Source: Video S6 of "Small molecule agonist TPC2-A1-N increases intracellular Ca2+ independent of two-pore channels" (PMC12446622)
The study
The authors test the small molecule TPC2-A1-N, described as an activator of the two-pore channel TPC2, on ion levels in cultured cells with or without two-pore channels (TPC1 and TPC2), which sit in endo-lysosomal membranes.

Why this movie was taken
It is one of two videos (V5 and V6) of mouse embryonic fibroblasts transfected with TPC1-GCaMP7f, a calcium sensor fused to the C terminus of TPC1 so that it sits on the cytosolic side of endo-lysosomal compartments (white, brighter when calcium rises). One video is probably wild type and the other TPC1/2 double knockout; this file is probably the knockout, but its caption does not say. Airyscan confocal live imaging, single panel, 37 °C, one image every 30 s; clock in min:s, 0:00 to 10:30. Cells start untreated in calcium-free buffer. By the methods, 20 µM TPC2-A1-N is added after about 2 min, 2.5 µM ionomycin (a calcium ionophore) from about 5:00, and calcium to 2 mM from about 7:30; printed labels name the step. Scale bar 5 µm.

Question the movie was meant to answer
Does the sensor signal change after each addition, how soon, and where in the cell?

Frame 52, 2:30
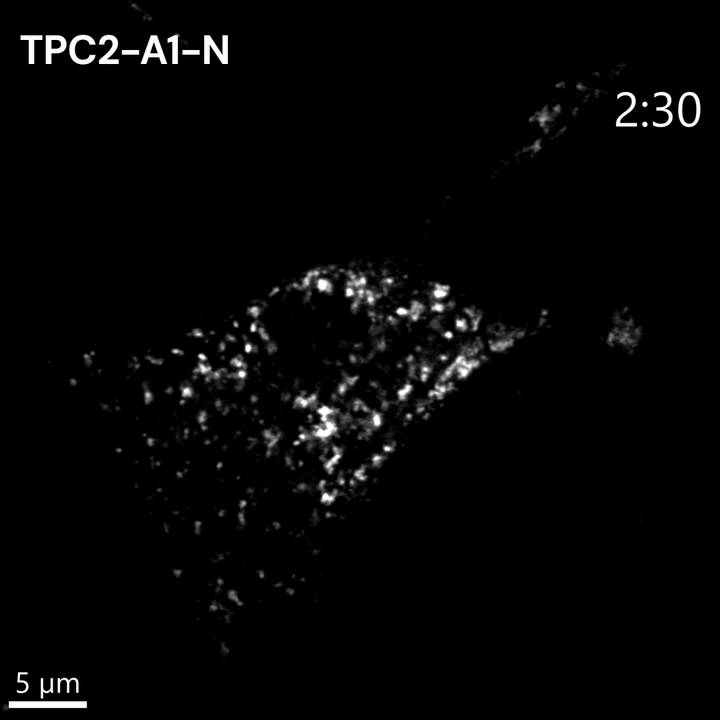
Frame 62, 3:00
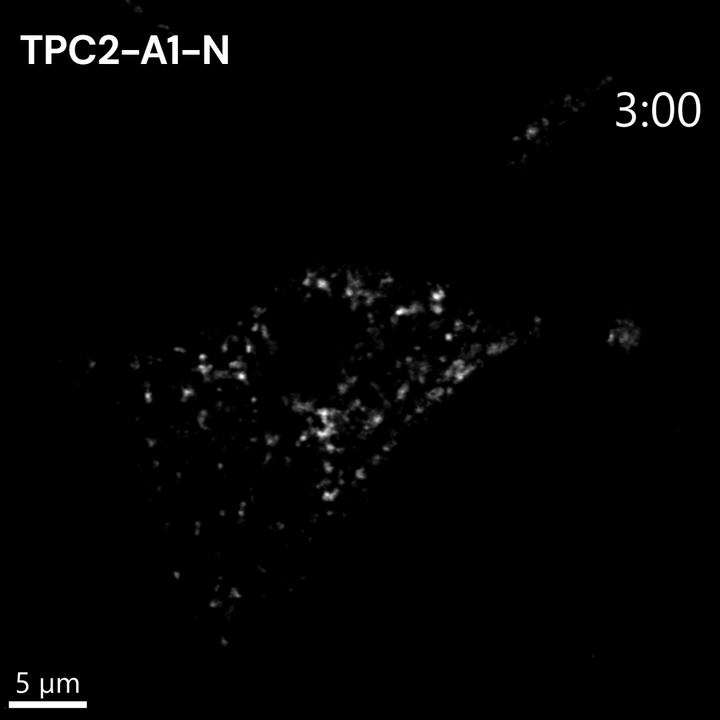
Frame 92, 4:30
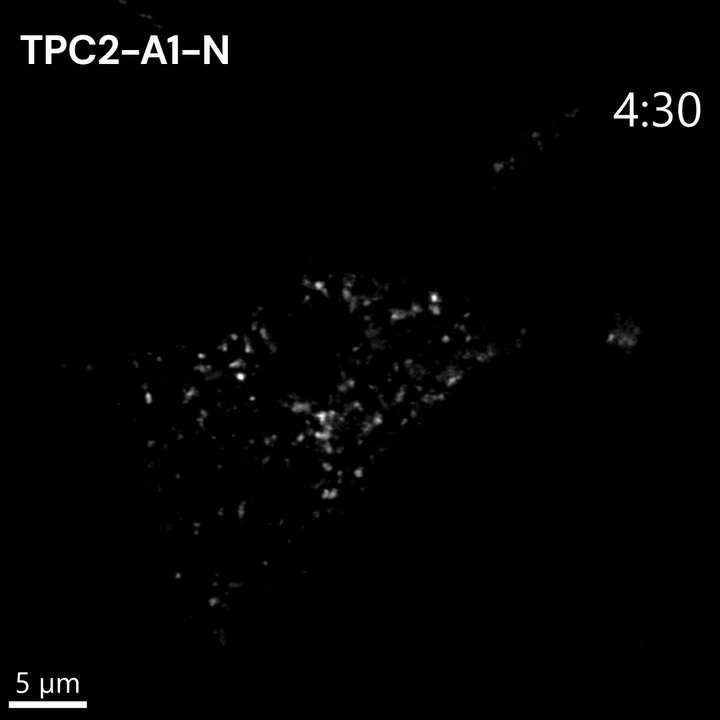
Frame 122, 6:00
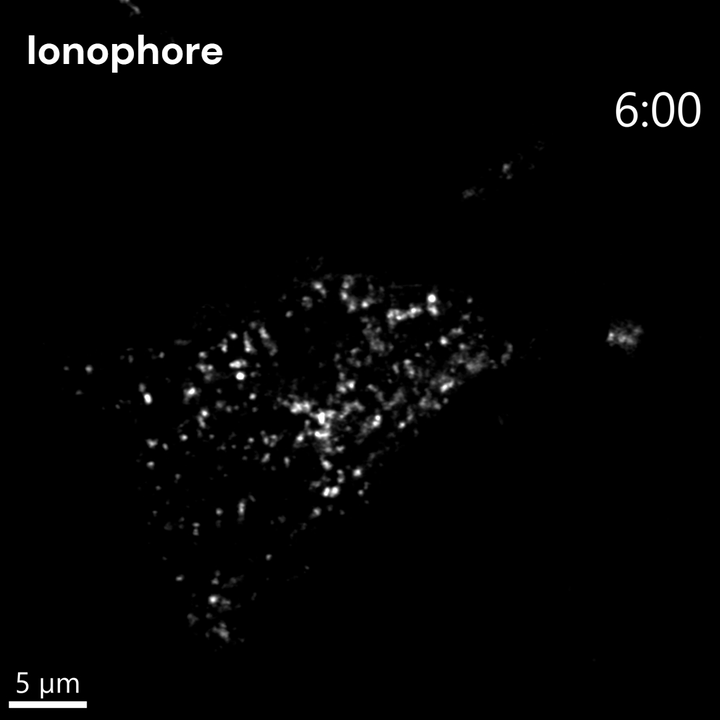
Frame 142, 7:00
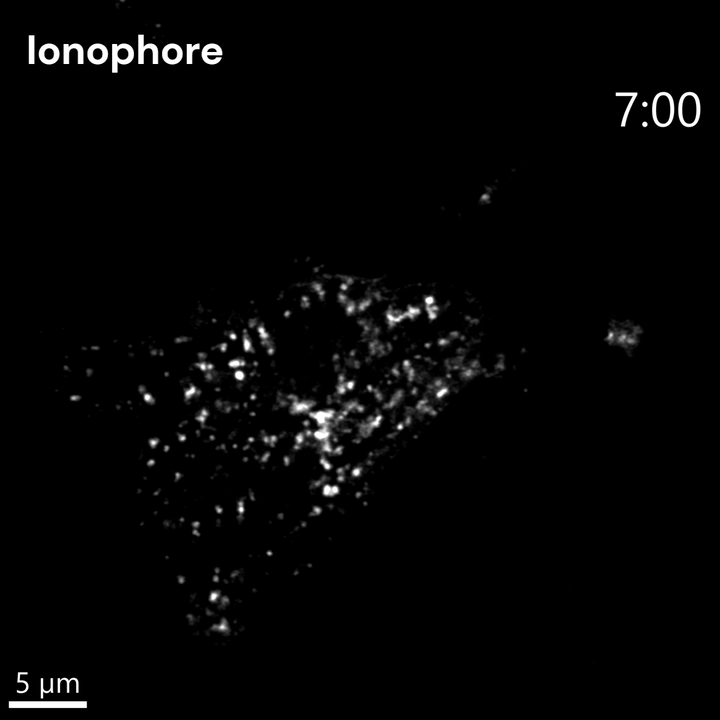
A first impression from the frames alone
Vesicle traffic stops within about 30 s of TPC2-A1-N and does not restart. Frames: untreated vesicles regroup in every 30 s step up to 2:30. From 2:30 to 3:00 the pattern freezes, and recognisable groups (the clump below the nucleus, the bar above and beside it) can be followed to 10:30 through ionomycin and restored calcium. Established: long-range vesicle movement needs motors, ATP and microtubules, and a calcium rise or acidified cytosol can impair it. Inference: the arrest outlasts the brief rise and begins while the signal is low, so sustained high calcium cannot be what maintains it at first. ATP loss, an uncoupler-like effect or cytosolic acidification could explain the arrest and the later dimming together, possibly without TPC2, since the companion cell does the same. The background names only ion levels, so a general halt of transport would be an unreported effect and would complicate reading the calcium data.

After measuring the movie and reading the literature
Drug freezes lysosomes even without its target channel
Within about 30 to 60 seconds of adding TPC2-A1-N, endo-lysosomes nearly stopped moving in the one wild-type cell and the one cell lacking native TPC1 and TPC2 that were filmed; the cause, and whether vehicle alone would do it, were not tested.

What could not be tested comes first: no movie has a vehicle step with this sensor, a washout, or sampling faster than 30 s, and nothing measures ATP, pH or actin.

Endo-lysosomes in the untreated knockout cell rearrange constantly: images 30 s apart correlate at only 0.21-0.34. Between 2:30 and 3:00, just after TPC2-A1-N, this jumps to 0.69, then stays near 0.90 through ionomycin. A static blob beside the cell scores 0.91-0.95 before the drug, so the treated cell is close to motionless. Drift, dimming and compression do not produce this; dimmed and re-encoded untreated frames stay at 0.21-0.35. The pattern still creeps: similarity to the 3:00 image is 0.59 at 5:00 and 0.18 at 10:30.

The wild-type cell of S5 also arrests (0.26-0.38 to 0.84-0.96), about 30 s later. When calcium returns, its pattern changes again (r down to 0.38), with rounding and focus change. So arrest is seen in 2 of 2 cells, and 'does not restart' in 1 of 2. The companion process could not be scored.

The ER movies contain a DMSO step that does not stop the network. After TPC2-A1-N, ER similarity exceeds a dimming simulation clearly in 3 of 4 movies and weakly in the fourth, a knockout. Fading and break-up of the ER make this supportive only.

The legend names this file as knockout, so native TPC2 was not needed in this cell, though it carries TPC1 in the sensor. The mechanism is open. The compound is an acidic cyano-hydroxy-acrylamide, plausibly a proton carrier that drains energy; that is inference. Equally likely, the calcium rise freezes organelles through INF2 actin, known to stop lysosomes, mitochondria and ER for a few minutes; only 2.5 min pass here before ionomycin could renew it.

The source paper reports ion signals and fluorescence, not motion; Fig. S11 could not be displayed. But the effect is not unreported: Gerndt and colleagues in 2020 stated that TPC2-A1-N strongly and reversibly impairs vesicle motility in HeLa cells and linked it to TPC2 and lysosomal alkalinisation. What is left as new is the arrest in one cell without native TPC1 and TPC2, which questions that link. Their pore-mutant video, not seen by me, could already bear on it.

Deciding test: fast LAMP1 tracking in knockout cells with vehicle, BAPTA, INF2 loss, and ATP and pH sensors.

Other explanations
1. Calcium-triggered actin reset (about 40%, level with uncoupling). Wales 2016: calcium rises freeze lysosomes, mitochondria and ER within seconds through INF2 actin. For: abrupt onset at the calcium spike. Against: it normally reverses within a few minutes, and the arrest lasts past 7:00; but drug alone is seen for only 2.5 min and ionomycin could renew it. Not excluded. 
2. TPC2-dependent arrest, as Gerndt 2020 proposed (under 10% as sole cause here). Against: 1 of 1 KO cell arrests. 
3. TPC1 carried by the sensor (about 8%). Against: ER slows in cells without that sensor, but in KO clearly in only 1 of 2. 
4. Vehicle or fluid addition (about 7%). Against: DMSO does not stop the ER in S1-S4, apart from slight drift in S1. Untested for endo-lysosomes. 
5. Dimming, compression or selective visibility of immobile vesicles (under 5% for endo-lysosomes). Against: simulations, and stillness when vesicles brighten in the KO cell. For the ER it is a real limit: r near 1.00 in almost black frames is an encoding effect.

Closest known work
Nearest: PMC7108868 (Gerndt 2020), opened at matching passages. It states that vesicle motility was strongly impaired by TPC2-A1-N but not TPC2-A1-P, reversibly and in time with the vesicular pH rise (Video 2, HeLa with TPC2 WT or pore mutant), and couples this to TPC2 activation. Same: compound, organelle class, arrest. Left as new: the arrest in a TPC1/2-KO fibroblast, and possible ER slowing. I did not view their Video 2, so whether the pore mutant was spared, and hence whether TPC2 independence was already visible there, is unknown.
PMC5140269 (Wales 2016), opened: calcium rise transiently freezes lysosomes, mitochondria and ER. Same: rapid general arrest. Different: other stimuli; reverses.
PMC11245118, opened at passages: INF2 activity alters organelle motility; not this compound.
PMC3194257, opened: NAADP in muscle; no arrest described.
PMC13462750, search listing only: TPC2-A1-N and store-operated entry.

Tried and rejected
Rigid drift, dimming, quantisation and thresholding and re-encoding did not reproduce the freeze. Repeated video frames were removed by using one image per 30 s. Late ER correlations of 0.9-1.0 in near-black frames were discarded. The companion-process test was uninformative. A check returned nothing, and checks stopped before their displacement and local-registration results, so none is claimed. Searches for an ATP or mitochondrial off-target effect of TPC2-A1-N found no paper, which is not proof of absence.

